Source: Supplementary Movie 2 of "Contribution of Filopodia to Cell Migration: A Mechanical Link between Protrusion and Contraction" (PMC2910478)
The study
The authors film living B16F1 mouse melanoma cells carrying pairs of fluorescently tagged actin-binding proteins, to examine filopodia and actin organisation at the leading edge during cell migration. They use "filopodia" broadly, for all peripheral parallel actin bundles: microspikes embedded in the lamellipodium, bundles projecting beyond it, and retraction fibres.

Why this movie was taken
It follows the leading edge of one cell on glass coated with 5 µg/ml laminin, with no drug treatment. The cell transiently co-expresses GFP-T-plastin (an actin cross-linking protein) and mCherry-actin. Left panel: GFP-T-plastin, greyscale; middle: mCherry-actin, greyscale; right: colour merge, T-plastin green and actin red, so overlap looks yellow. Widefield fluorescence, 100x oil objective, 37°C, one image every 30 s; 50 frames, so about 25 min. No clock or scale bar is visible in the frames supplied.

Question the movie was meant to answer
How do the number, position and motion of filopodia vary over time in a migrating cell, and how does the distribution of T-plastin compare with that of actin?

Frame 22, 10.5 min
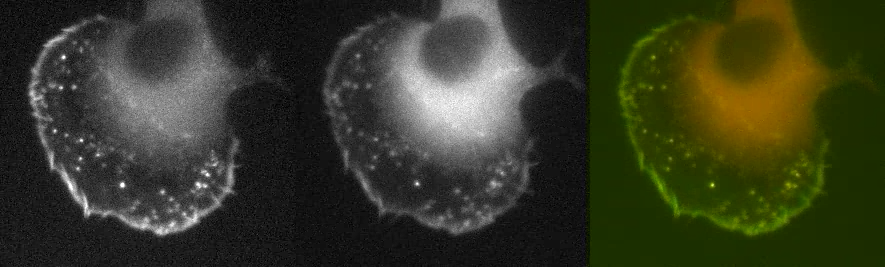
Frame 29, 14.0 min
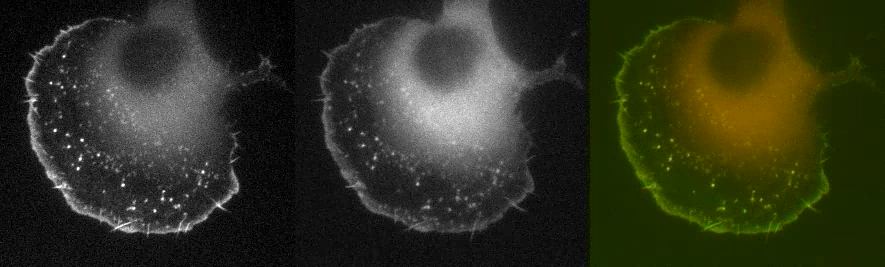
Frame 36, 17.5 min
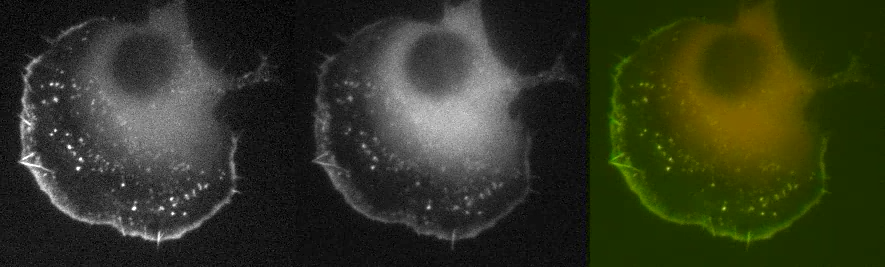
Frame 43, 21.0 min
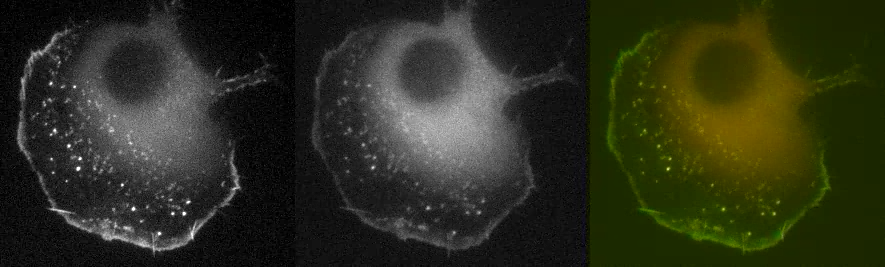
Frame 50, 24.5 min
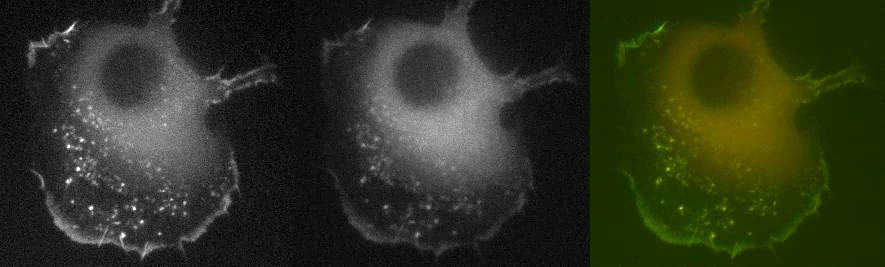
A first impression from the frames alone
The lamellipodium fails at one stretch and the loss spreads both ways along the edge. Seen: the flank rim is continuous at 21.0 min, collapses from about 21.5 min, has a gap by 22.0 min, and the gap then lengthens toward both the upper flank and the lower margin until two fronts remain. T-plastin and actin leave together, while faint cytoplasm still reaches near the old outline and the puncta behind stay sharp. Inference: assembly stops at one place and the stop spreads to neighbouring rim, as a travelling inhibitory or contractile signal, or a mechanical unzipping, would do. Simple retraction would be expected to move membrane and actin back together. The background does not predict this splitting, and it happens without a drug.

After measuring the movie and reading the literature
Cell front tears open and gap spreads
In the last three minutes of the film of one crawling melanoma cell, the bright actin rim at the front disappears at one small spot, close to where an actin bundle had just moved inward, and the gap then widens in jumps in both directions until the front is split in two.

What is missing comes first. The spread was measured in 1 event in 1 cell. Gap ends were not tracked in the other movies, and departing bundles that do no harm were not counted. No membrane, myosin or signalling marker exists here, so cause and mechanism are untested.

A crawling melanoma cell keeps its front by building a thin actin rim. In this movie the rim is continuous until 21.0 min. At 21.5 min it breaks at one short stretch of the left flank; by 24.5 min about 106 px of it, roughly 18 um by the paper's scale bar, has gone. Loss starts near 190 degrees and reaches 162 degrees on one side and 206 on the other over three minutes, so the stretch was not lost all at once. T-plastin and actin go within one or two frames of each other. Focus, saturation and bleaching do not explain it: puncta and the surviving rims stay sharp and bright.

The spread is not a smooth front. At 22.5 min two gaps flank a remnant, a stretch on the lower side goes within one frame, and the upper end waits for a minute before jumping. Average end speeds of 2-4 um/min depend on threshold. Several weak points failing in turn therefore remain a rival to a travelling signal or unzipping.

The first reader's contrast with simple retraction is only partly right. The faint outline also moves inward in the gap, although less abruptly than the rim disappears. Yet retraction does not predict loss: some sectors retracted and kept their rim, others hardly moved and lost it (Spearman -0.06).

One lead concerns the origin. A thick bundle lay on the rim there, forked inward at 19-20 min and was gone before the rim thinned and broke. It is a single coincidence. The source text says lateral filopodia of this same cell moved inward while it went on protruding, and a dim patch lower on the rim recovered.

By eye, fronts open into separate lobes in 3 of 5 other movies, which suggests an ordinary behaviour of these cells. The paper describes this cell as continuing to protrude; its 22.5 min panel shows the weak flank unmarked, and the end is not shown. Lateral waves, splitting bulges and lamellipodium collapse cycles are known, including in melanoma cells. What remains new is one measured example and one testable lead.

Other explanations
Travelling inhibition or excitable actin/Rho wave (0.3 as means of spread): for, sequential loss with little prior retraction on the lower side; against, jumps, a remnant left behind at f46, no sensor. Mechanical unzipping or contraction (0.25): for, bundle at the origin; against, loss jumped ahead of the gap end, no myosin or adhesion label, and the paper finds myosin does not reach lateral filopodia in fan-shaped cells. Independent failures at several weak points that merge (0.25): for, two gaps at f46 and stepwise growth; against, the overall outward order. Lift-off or folding out of focus (0.15, can coexist): for, soft faint boundary in the gap; against, no bright fold in either channel. Plain retraction of membrane with actin: partly true, as the faint outline moves in from about 127 to 115 px (186-200 deg) and 126 to 108-110 px (174-184 deg) over f43-50, with large threshold dependence; no membrane marker. Phototoxicity as contributor (0.15): the authors warn of it; the rest of the rim persists. Bleaching, focus or display: below 0.03.

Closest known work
Nearest opened: PMC3914813 (passages). Same: reviews lateral waves round cells, bulges that split and travel both ways along the edge (Machacek and Danuser V-state), and lamellipodium collapse cycles of about 10 min, with similar observations in melanoma cells. Differs: no loss front followed both ways from one site in the passages read. Left as new: one measured example, its order and rates, and the position of the preceding bundle. PMC7380942 (passages): Rac1/RhoA waves driving protrusion-retraction cycles; a candidate agent, not this event. PMC10150694 and PMC9033267: openings of abstracts only; competing fronts in neutrophils, leading-edge stability. PMC2910478 (source): opened.

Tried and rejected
Rejected: focus, saturation and bleaching. First polar rim measure was contaminated by puncta and cytoplasm and was replaced by a ridge filter with an outside-cell null. Retraction as predictor of loss order: no relation. Needed but not run (call budget spent): gap-end kymographs in f1, f4 and f7; a count of bundles that leave the rim with and without later loss; chance level for the bundle-gap coincidence. Cannot be run on these data: membrane marker, myosin or Rac/Rho sensor in this cell, faster sampling. An earlier version of this report said other bundles peel harmlessly as if counted; I did not count them. Six literature queries, open papers only.

